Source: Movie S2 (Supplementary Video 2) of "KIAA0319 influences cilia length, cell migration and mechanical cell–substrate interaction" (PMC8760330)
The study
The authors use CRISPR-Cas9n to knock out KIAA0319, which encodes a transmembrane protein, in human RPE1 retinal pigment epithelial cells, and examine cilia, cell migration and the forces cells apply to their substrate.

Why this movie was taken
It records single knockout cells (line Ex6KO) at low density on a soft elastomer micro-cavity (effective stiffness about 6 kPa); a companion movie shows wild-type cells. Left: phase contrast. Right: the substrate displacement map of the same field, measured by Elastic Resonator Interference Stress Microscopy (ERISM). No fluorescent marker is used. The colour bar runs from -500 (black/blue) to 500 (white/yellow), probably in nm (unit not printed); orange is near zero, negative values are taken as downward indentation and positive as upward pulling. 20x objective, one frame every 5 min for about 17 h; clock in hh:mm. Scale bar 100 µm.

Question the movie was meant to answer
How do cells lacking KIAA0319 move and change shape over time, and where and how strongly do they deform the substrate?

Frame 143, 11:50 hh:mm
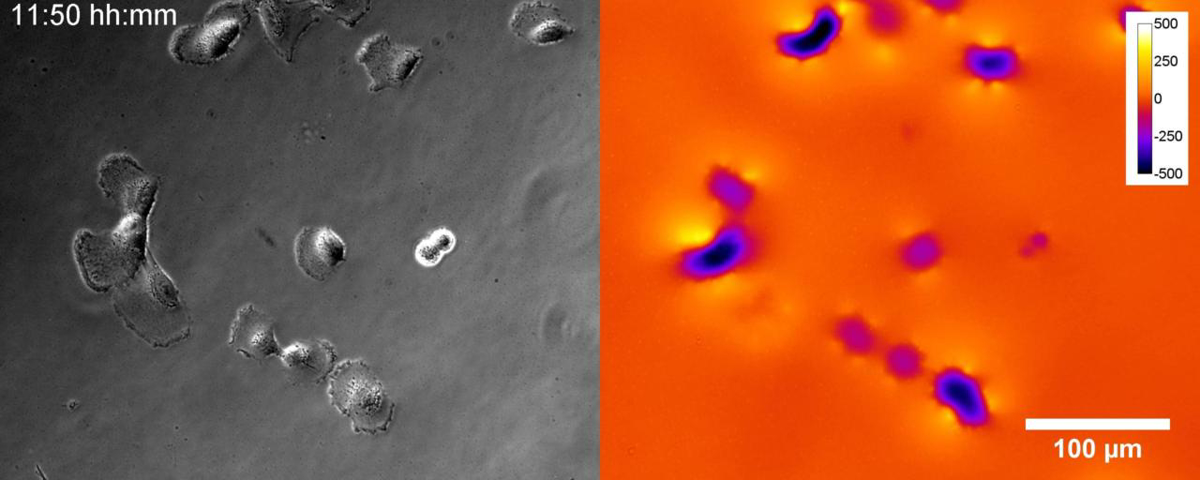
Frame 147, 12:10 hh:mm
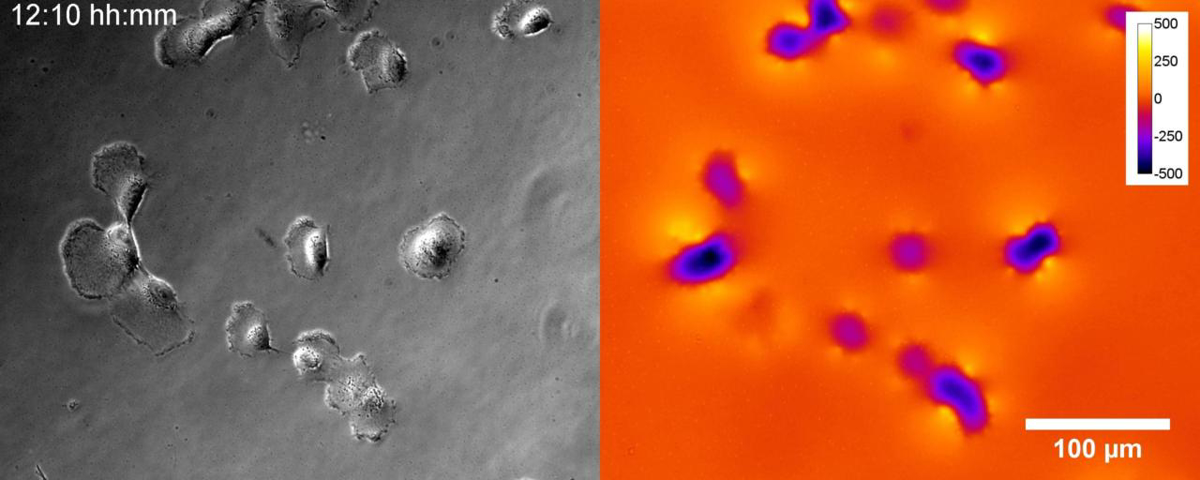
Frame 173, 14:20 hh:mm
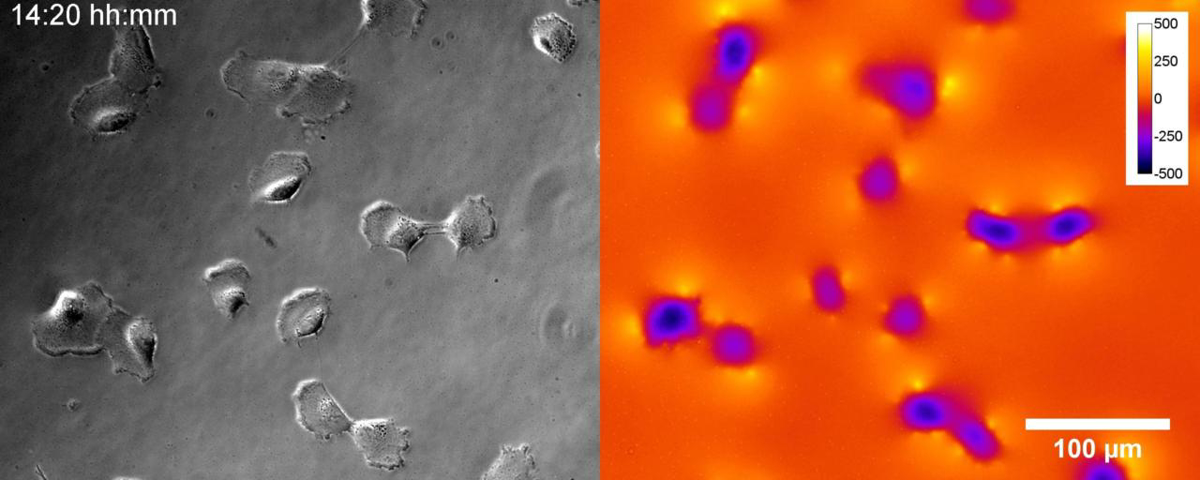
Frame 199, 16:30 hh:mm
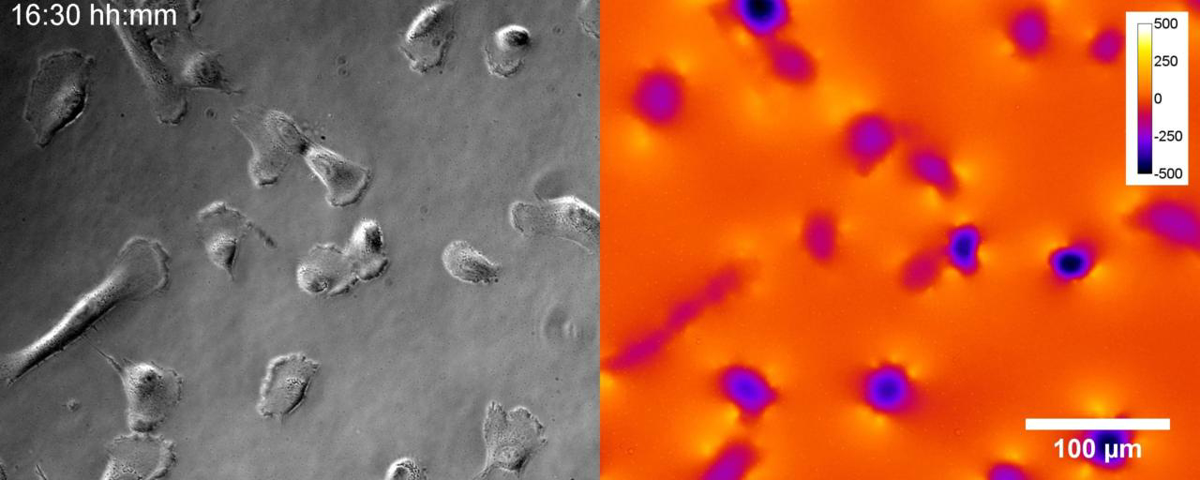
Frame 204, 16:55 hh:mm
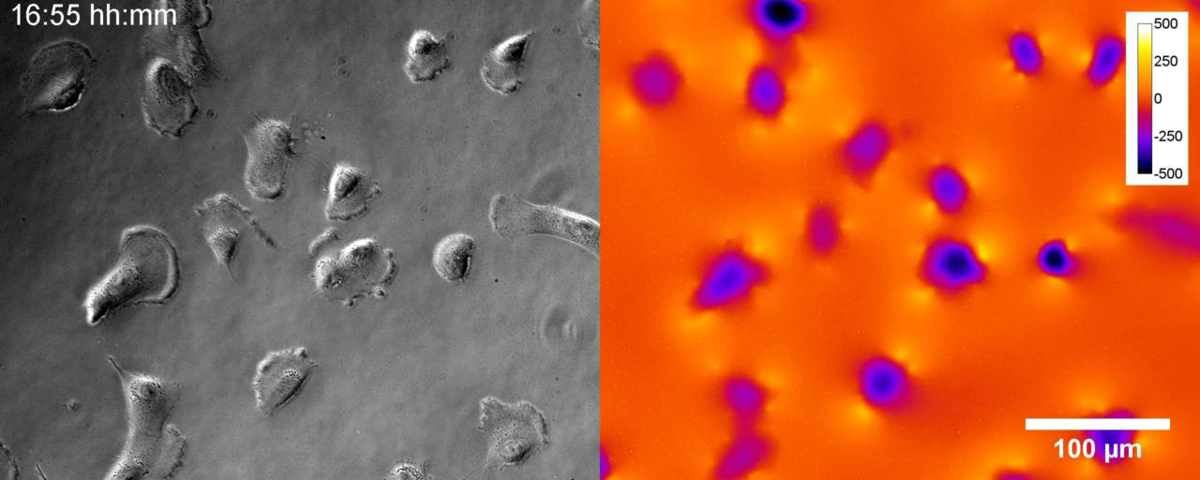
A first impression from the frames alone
Sister cells keep similar pull for hours, so contractile state may be inherited. Seen: the lower-middle sisters both stay shallow (roughly -110 to -250) from respreading to at least 15:55, and one stays near -180 to 16:55. The lower-right sisters both read about -300 to -400 around 14:55-15:25. The right-hand sisters both read near or beyond -450 just after their bridge breaks. Overlap cannot explain the similarity once the dents are separate. Earlier notes stressed different recovery rates between pairs; the new point is agreement within pairs that lasts beyond separation. Inference: daughters may inherit adhesion or actomyosin level, or cell size. Three pairs, sometimes sharing surroundings, could agree by chance, and the right-hand pair diverges by 16:15.

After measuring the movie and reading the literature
Sister-cell pull likeness is suggestive, not established
One of three pairs of new sister cells pressed equally weakly on the soft substrate for about four hours, but across the three pairs the likeness cannot be told from chance, and three pairs are too few to rule inheritance in or out.

What the claim needs is that sister cells pull more alike than unrelated cells of the same age. That test was run and did not separate kinship from chance; nor did it have the power to exclude kinship.

What is seen: colours were decoded, dents tracked and kinship followed in phase contrast. Of the three named pairs, one fits fully. The lower-middle sisters are both weak for about four hours, -178 and -183 nm, 78 and 90 µm³. The lower-right sisters match in depth, but one displaces nearly twice the volume, which is the authors' own measure of force. The right-hand sisters match for a few frames, then are 117 nm apart after 20 minutes; the deeper one sits at the colour floor in 22 of 29 frames. The latter two are followed apart for about two hours only.

The six daughters were born within about 80 minutes. Of 15 ways to pair them, the true one ranks first or second by depth and second by volume across windows, falling to sixth by volume at the end as cells touch or leave. The best attainable p is 0.067. The effect is one weak family against two strong ones; among the four strong daughters kinship says nothing. Two earlier families split one for, one against, the latter reaching -349 against -161 nm. Permuting within each period gives p of 0.09-0.13 for depth and 0.20 for volume.

The method does work: it matches each cell to itself about an hour later with r of 0.96-0.99, though a four-cell check over five hours fails. So a cell's force level lasts at least an hour. But simulation shows that even a sister correlation of 0.7 would put the true pairing first in only 29% of such trials. The failure is thus weak evidence.

In favour of inheritance, the weak pair had the weakest of three mothers. Against a simple size explanation, rough spread area does not follow kinship. Shared surroundings remain open, since some unrelated neighbours match equally well. Wild type cannot decide: its two pairs agree, but so do strangers. Cause is untested throughout.

The paper plots force per cell and over time, never by kinship. Sister likeness is well shown for proliferation in mouse organoids and for bacterial traits. If confirmed with tens of pairs, force would be a further trait of that kind; these three knockout pairs only suggest it.

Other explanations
Inherited contractile or adhesion level (about 25%). FOR: lower-middle pair; f68 pair 33/35 (82 v 99 µm³); the weak pair had the weakest of 3 mothers in the 2 h before rounding (172 v 363 and 312 µm³). AGAINST: f22 pair 31/36 differ, -243 v -163 and -349 v -161 at f126; lower-right volume 1.9-fold apart; right-hand depths split in 20 min; 3 mothers only. Mechanism untested.

Inherited size or spread area (about 10%). Rough phase areas put the true pairing 2nd to 13th of 15, against visible spread as the cause; segmentation is poor where cells touch and cell volume was not measured.

Shared place or neighbours (about 10%). Sisters are 58-81 µm apart. Unrelated neighbours can match (53/35 at 75 µm, log difference 0.00; 50/51, 0.09) or not (41/53, 0.74; 41/42, 1.05). No distance trend, 4 near non-sister pairs.

Display clipping and merged dents: real, and they inflate likeness in the right-hand pair, but cannot make the lower-middle pair alike.

Knockout effect: not testable, because late wild-type cells span only -136 to -226 nm.

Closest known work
PMC9708068 (opened at passages): mouse intestinal organoids, about 1,000 sister pairs; 97% share proliferative outcome when death is ignored and cycle duration correlates at R=0.8. Same: mammalian sisters compared with other pairs. Differs: proliferation, not force; large n.
PMC7932692 (opened at passages): E. coli sisters compared over time with unrelated neighbours as control; memory is trait-specific. Same design; different organism and traits.
Abstract openings only: PMC7614879 (contractility and respreading after mitosis, retraction fibres as memory of interphase shape), PMC6039982 (A549 pedigree correlations), PMC5559607 (bacterial sisters individualise).
Left as new, if real: likeness of substrate force between sisters. Not found in 10 keyword searches of open titles and abstracts. Mirror-image fibroblast sisters are a recalled lead that the search did not return.

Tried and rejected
Pooled permutation of five pairs (p=0.022 depth, 0.037 volume): rejected because it mixes times and places and moves to 0.029-0.143 (depth) or 0.048-0.086 (volume) when one pair is dropped.
My first f68 assignment (31/35) was wrong; close frames show 33/35. Corrected before testing.
My first verdict treated the failed test as near-proof of no effect; the power simulation shows it is not, so I moved from 'not real' to undecided.
Not scored: KO divisions near the top edge or colour bar (about f60, f138, f150), and WT pair f158, whose lower daughter stays against another cell.
Checked: no repeated or spliced frames seen; no neighbour-distance trend.

